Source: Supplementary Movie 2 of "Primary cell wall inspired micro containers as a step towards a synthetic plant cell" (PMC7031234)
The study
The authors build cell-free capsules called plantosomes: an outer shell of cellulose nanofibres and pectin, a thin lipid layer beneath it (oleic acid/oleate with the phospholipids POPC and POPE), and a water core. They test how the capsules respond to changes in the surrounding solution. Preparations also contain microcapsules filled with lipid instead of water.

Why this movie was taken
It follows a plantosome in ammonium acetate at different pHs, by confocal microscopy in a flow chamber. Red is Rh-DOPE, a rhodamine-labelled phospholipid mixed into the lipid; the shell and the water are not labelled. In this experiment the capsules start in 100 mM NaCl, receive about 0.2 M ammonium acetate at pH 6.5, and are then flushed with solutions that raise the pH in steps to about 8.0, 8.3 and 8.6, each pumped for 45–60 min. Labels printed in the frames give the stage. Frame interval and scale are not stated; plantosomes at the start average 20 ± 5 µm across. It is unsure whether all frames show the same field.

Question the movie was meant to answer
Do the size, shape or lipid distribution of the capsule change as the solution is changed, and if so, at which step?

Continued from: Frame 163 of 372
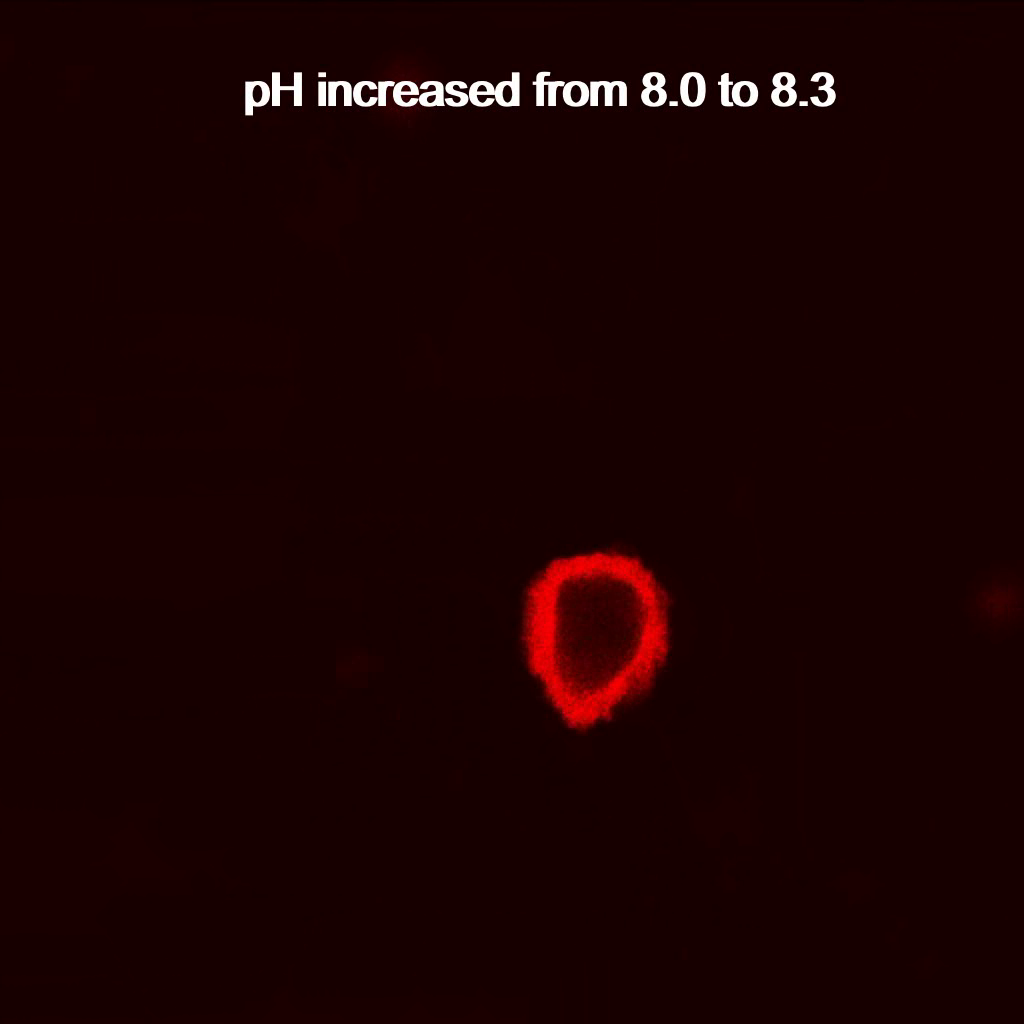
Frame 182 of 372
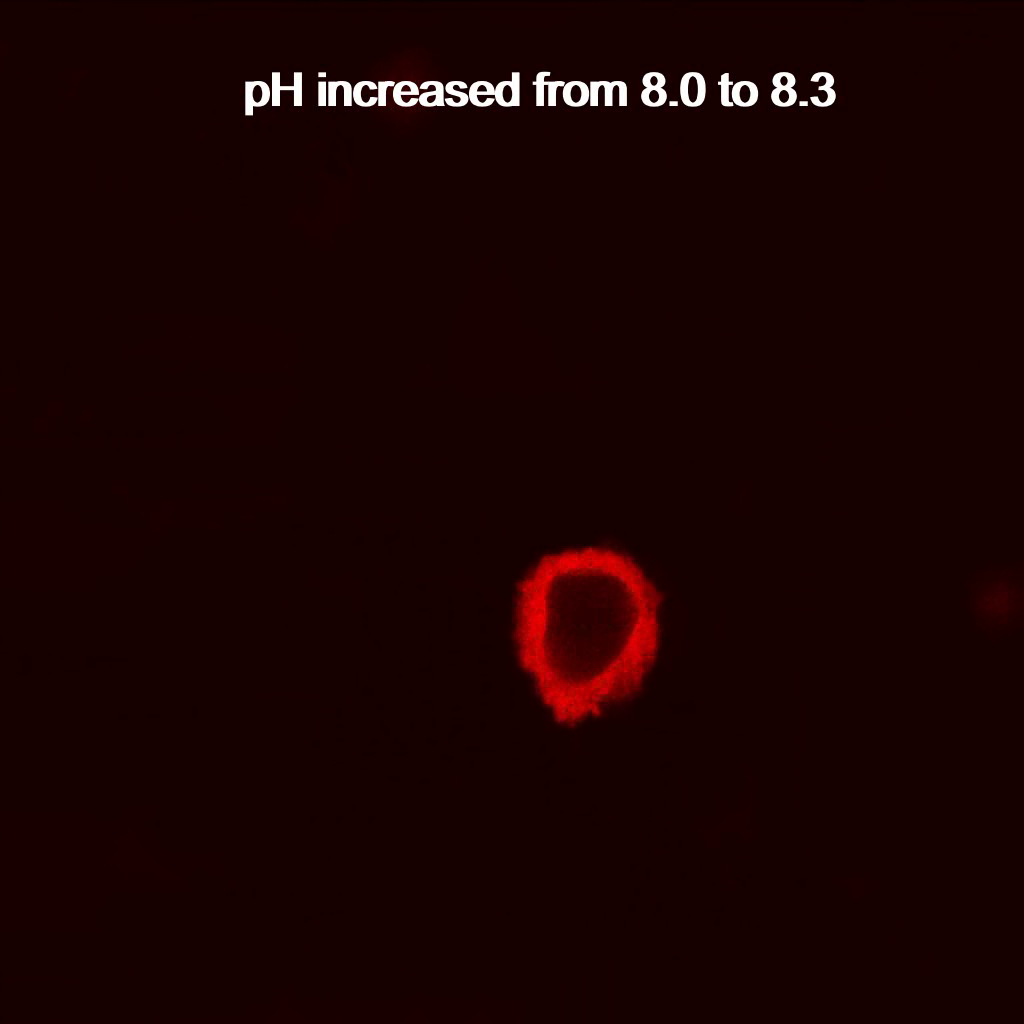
During the pH 8.3 step the lipid layer changes slightly while the plantosome keeps its size. The Rh-DOPE band gradually thickens at the pointed end, where the core withdraws and its inner edge becomes rounder, while the outer outline stays about the same length and width but turns blunter and more ragged at the tip. The core loses only about 5% of its sectional area. This looks more like lipid rearranging than renewed buckling or swelling.

Fluid lipid gathering in a sharp corner of a stiff shell would round its inner surface this way. More ionised oleate may also take up water between its layers and loosen the film. There is no sign yet that the label is diluted or lost: the Rh-DOPE signal holds steady until a single field-wide drop in brightness in the last frame, which also dims nearby particles and so comes from imaging. A tilted wall at the tip could mimic thickening, although the crisp inner edge argues against simple defocus. The ragged edge may be lipid entering or bulging through the porous shell; in another movie from this study, expanded plantosomes carry lipid tubules on their surface, but here the unlabelled shell leaves this a guess.

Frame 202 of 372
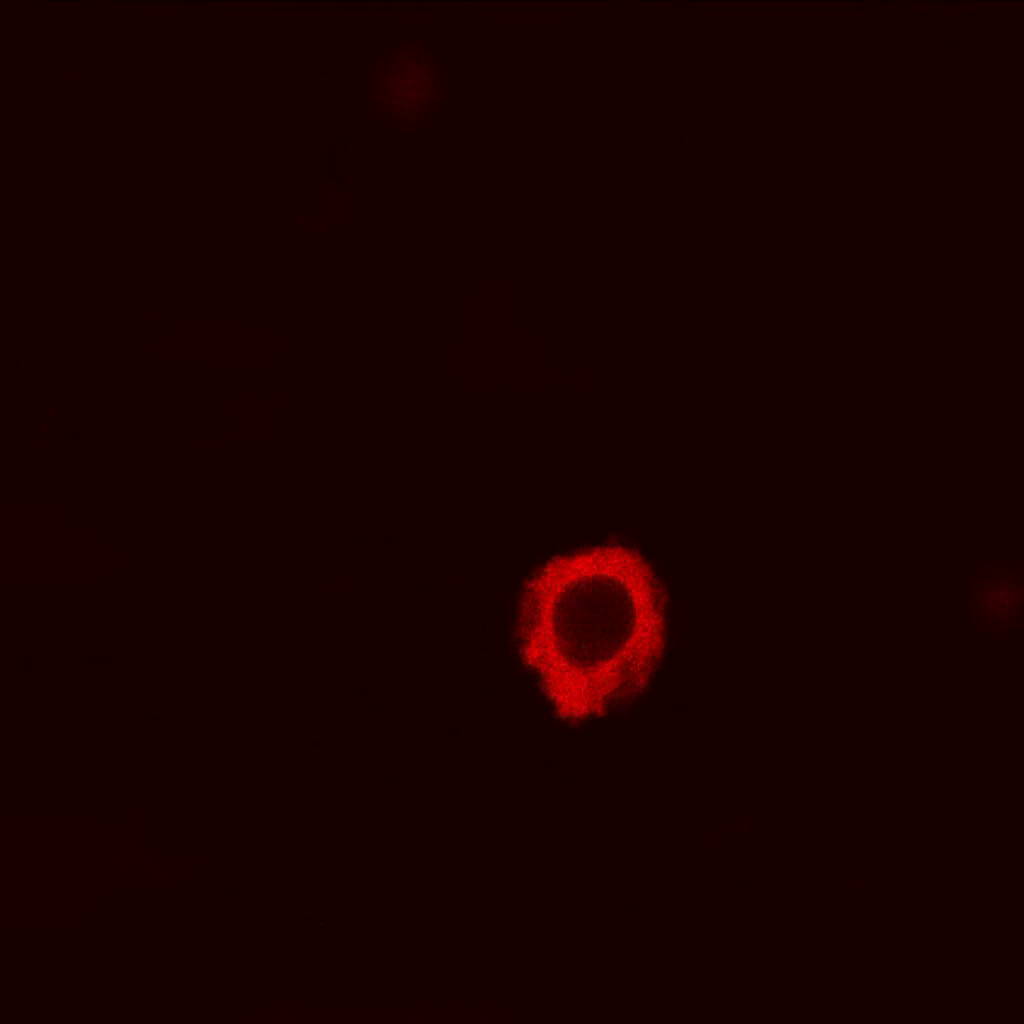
The lipid is now decoupling from the shell's shape: the water core contracts and rounds up while the plantosome's outer outline keeps nearly the same size and its blunt, ragged tip. This is slow at first and clearest at the end, when the straight inner flank disappears and the core becomes almost circular. The Rh-DOPE band widens around most of the circumference, so filling of the pointed corner, suggested earlier, is not the whole explanation.

A round inner edge inside an irregular outline fits a fluid, tension-bearing lipid–water interface free of the stiff shell, rather like a protoplast rounding up in plasmolysis. Here, though, lipid-bearing material fills the gap. The core is probably losing water while more ionised oleate hydrates and swells the film, or lipid flows in from above or below. The patchy, dimmer outer edge on one flank fits loosened lipid near or within the unlabelled shell. A focal shift toward a cap could also shrink the core, but the steady outer size and sharp inner edge make that less likely alone.

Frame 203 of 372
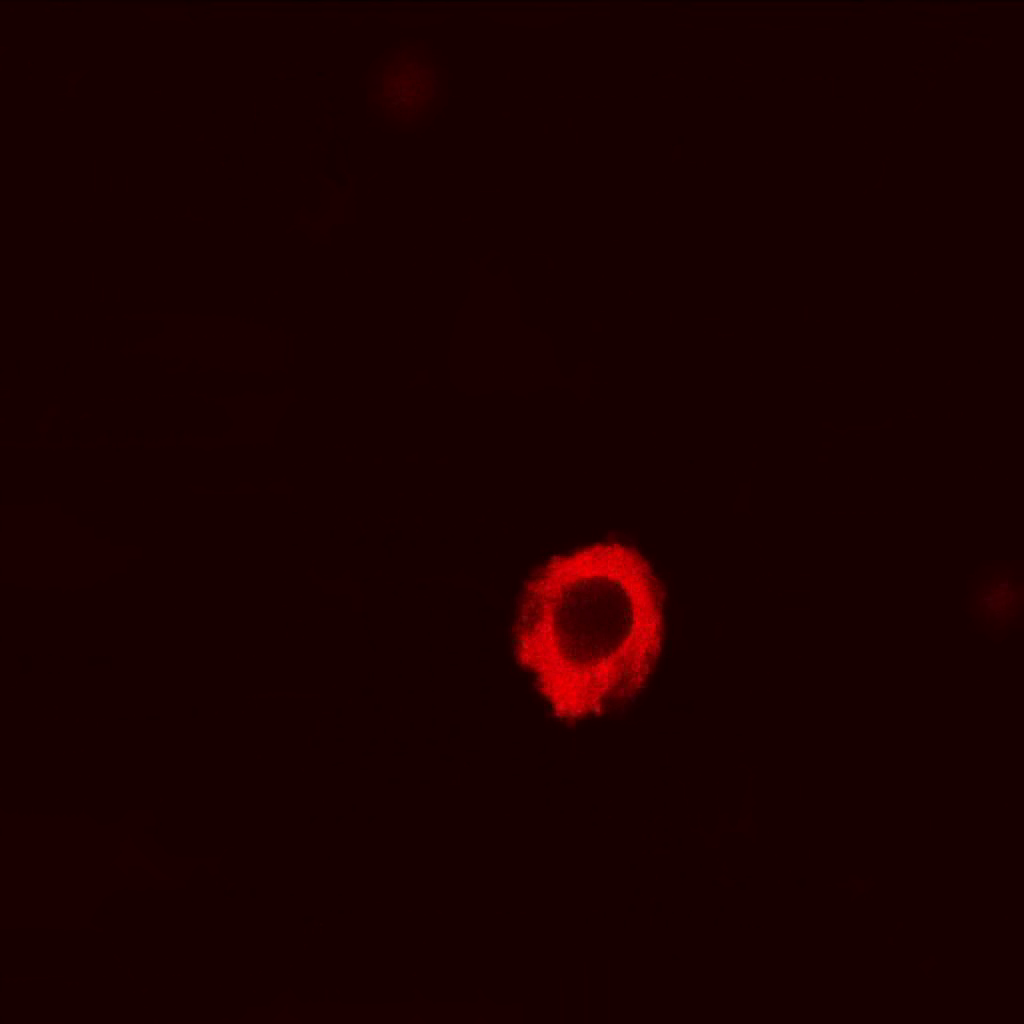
The water core continues to contract inside a plantosome whose outer section does not shrink. In this single step the core narrows by roughly a twentieth in both directions, somewhat faster than in the frames just before, while the Rh-DOPE band widens by a similar amount, mostly inward. This extends a steady frame-by-frame trend, so the contraction itself is real, but the size of this one step is not reliable because the whole field also brightens at once. It fits a core still losing water as hydrated, more ionised lipid occupies the space, though lipid moving in from outside the plane would look the same.

The inner edge is slightly less circular, with one side flattened where the band bulges inward. The lipid–water interface is therefore not a perfectly relaxed drop, and probably the film is pushing on it unevenly. The dim pockets in the outer band, on one flank and beside the ragged tip, persist and stand out more clearly, so the film is probably patchy, with less lipid or more water there. The brighter band does not show added lipid, since nearby particles brighten too.

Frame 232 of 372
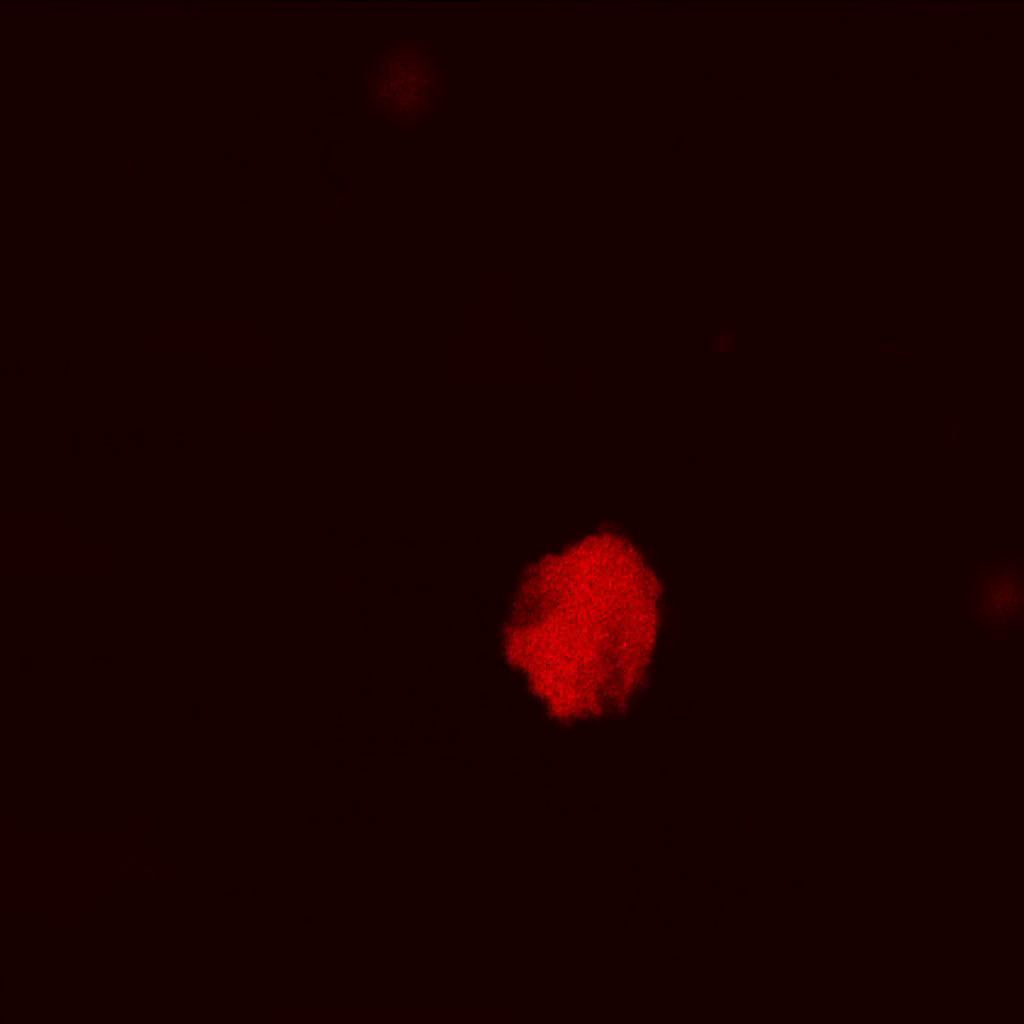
The lipid now fills the plantosome: its water core closes completely in this section, while the outer outline does not shrink and begins to enlarge slowly, by about 5% in area. The closure is steady and one-sided. Rh-DOPE-bearing material advances from the ragged tip while the core's opposite edge hardly moves, so the last remnant lies off-centre, becomes irregular and fades.

Filling without shrinkage suggests that the water is not all expelled, as earlier notes leaned towards, but partly taken up into the lipid. A thin layer probably holds too little lipid to fill the capsule undiluted. More ionised oleate could swell into a hydrated bilayer network or packed vesicles too fine to resolve. The Rh-DOPE band dims by about a tenth and turns grainier, which fits dilution, yet the total label in the section rises by about a seventh, so some lipid has probably also moved in from above or below the plane.

A focal shift into a lipid cap could also hide the core, but the nearly steady outline and the unchanged brightness of neighbouring particles argue against it. The dim flank pocket persists and the patch beside the tip spreads inward before partly fading, so filling is uneven. The shell probably remains as scaffold, but is unseen.

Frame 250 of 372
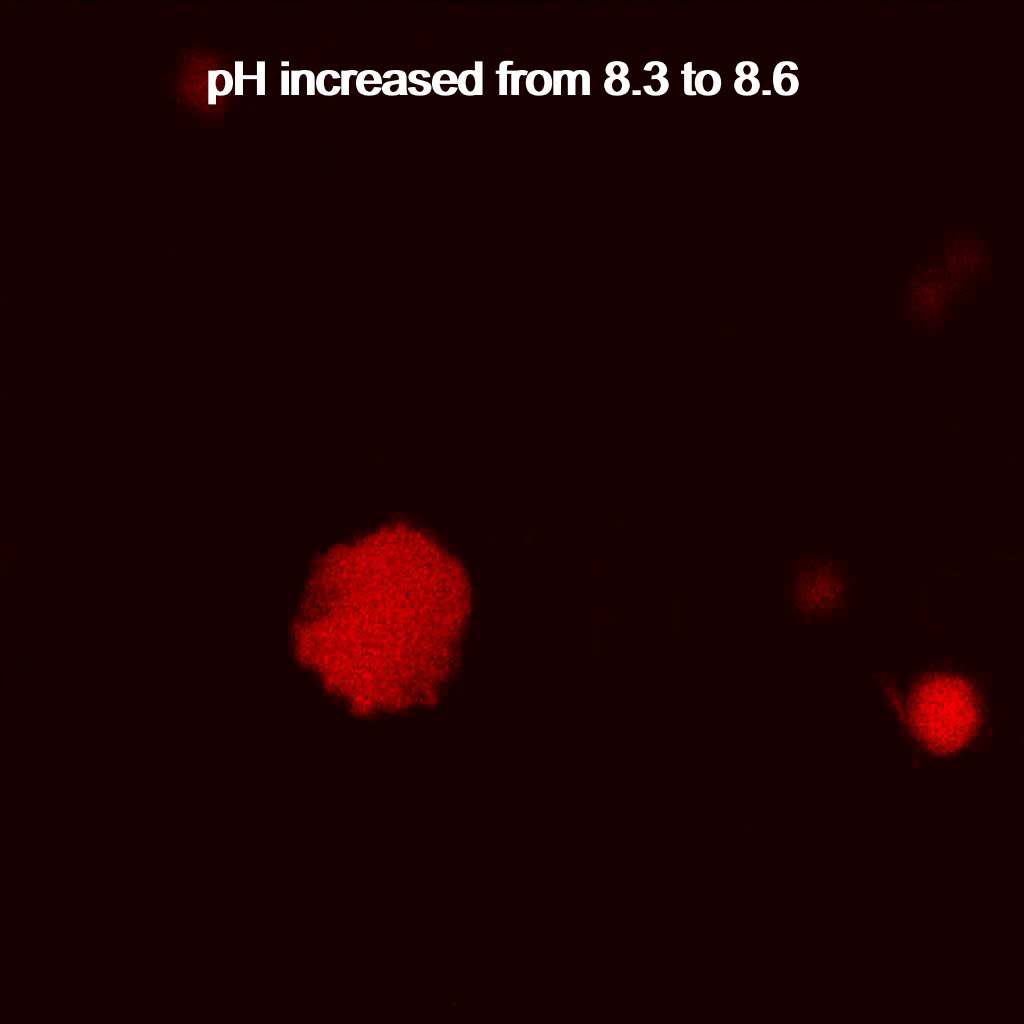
The filled plantosome keeps swelling, and the growth that began slowly at pH 8.3 speeds up around the change to pH 8.6. Between the start of this interval and the new label its section already gains several percent in width. After the label it widens by a further 8% or so while its length changes little. Hydrated oleate may now be pressing outward on a yielding shell. In another movie from this study, shells around oleic-acid-filled capsules also expand in alkali and survive as enlarged empty walls. The fastest widening here coincides with the whole field sliding, so a change of focus or tilt could add to it, but growth before and after the slide cannot come from that, and the ragged outline stays recognisable.

The dim patch beside the ragged tip vanishes and the flank pocket loses contrast in a single frame at the start, when out-of-focus particles also become twice as bright. The view or the depth of the optical section therefore changed, and this is not evidence that lipid spread into those spaces; a faint flank pocket remains. The water core does not reappear in the altered view, which strengthens the case that it has really closed.

A smaller, bright, round body trailing a thin lipid strand enters with the slide. It could be a lipid-filled microcapsule or another filled plantosome; its earlier state was not seen.

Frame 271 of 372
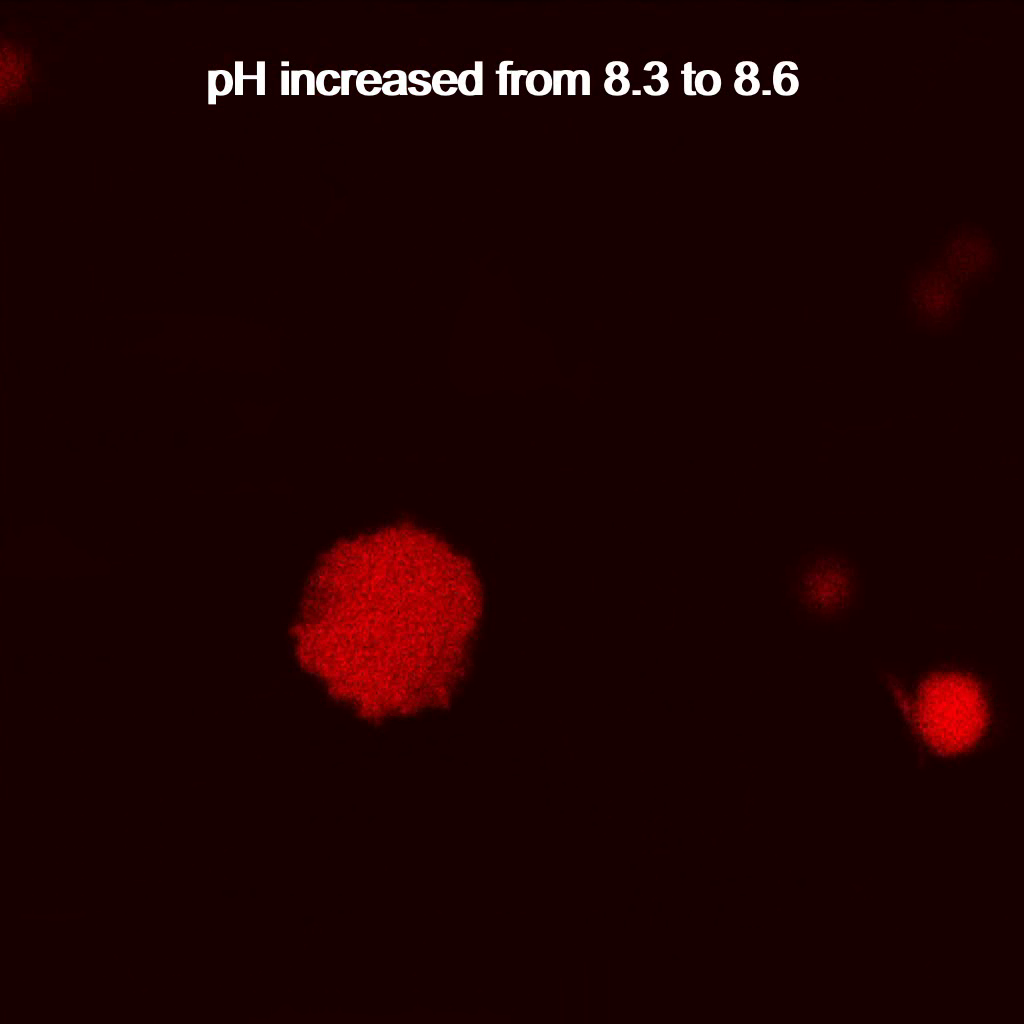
The filled plantosome keeps swelling slowly at pH 8.6, now in both directions: its section widens by about 7% and lengthens by 2–3%, without a jump. Growth goes on while the field is almost still and the neighbouring round body enlarges only slightly, so the earlier widening was probably not just sliding or focus, though slight tilt remains possible.

The Rh-DOPE signal falls by about an eighth as the section grows, roughly twice as much as in the neighbour or more, before the whole field is brightened near the end and hides the loss. This fits the same lipid diluted by incoming water more than general bleaching, although saturation could hide dimming in the neighbour. More ionised oleate probably makes the lipid sheets repel one another and take up water between them.

The knobs along the edge keep their arrangement as they move apart, suggesting a stretched scaffold or cohesive lipid gel rather than free-flowing oil. Whether the unlabelled shell stretches or lipid pushes through its pores is unresolved. The water core stays closed, and the flank pocket persists faintly.

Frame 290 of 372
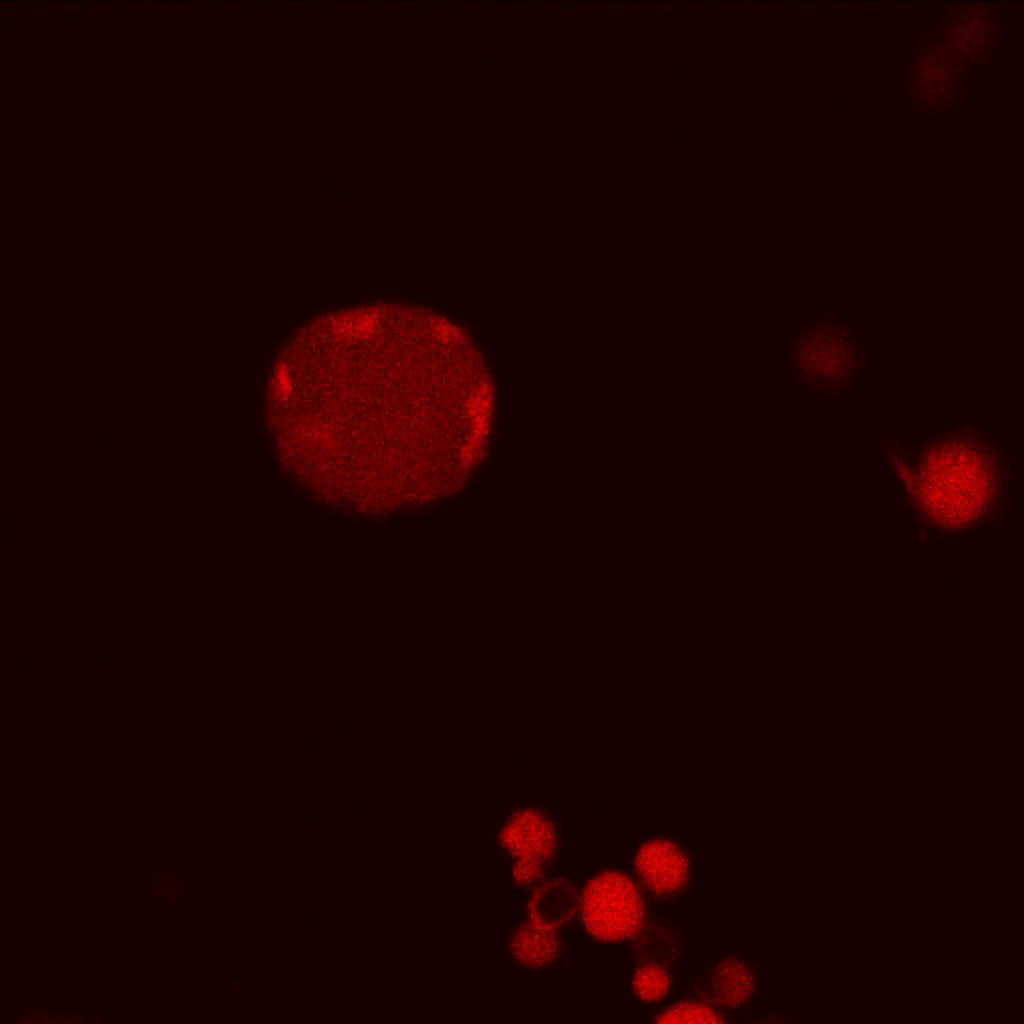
The plantosome swells further, and its lipid then separates into dilute and concentrated regions. The section widens by about 20% but lengthens by less than a tenth, with growth slowing late. The knobs along its edge flatten as it rounds up, so a wrinkled shell is probably being stretched smooth, although the shell itself remains unseen.

The mean Rh-DOPE signal nearly halves, while the total label in the section falls only by about a sixth, so most of the dimming is dilution as water probably enters the ionised oleate phase. Near the end, bright patches appear at several places along the periphery and enlarge while the interior keeps dimming. Probably the swollen phase is demixing: lipid gathers beneath or against the shell, leaving a more watery core that still holds dispersed lipid, perhaps vesicles or micelles. Lipid moving in from outside the plane could look similar.

The field slides again, bringing in a cluster of mostly lipid-filled bodies with one ring-like capsule. The neighbour dims by about a fifth to a quarter and a tracked body in the cluster by about a sixth, so bleaching, focus or their own hydration accounts for part of the loss seen in the plantosome, but not all of it. That cluster body widens by about a tenth, so the filled bodies respond too, only less strongly and without visible patches. The strength of the response therefore probably depends on each body's composition or history.

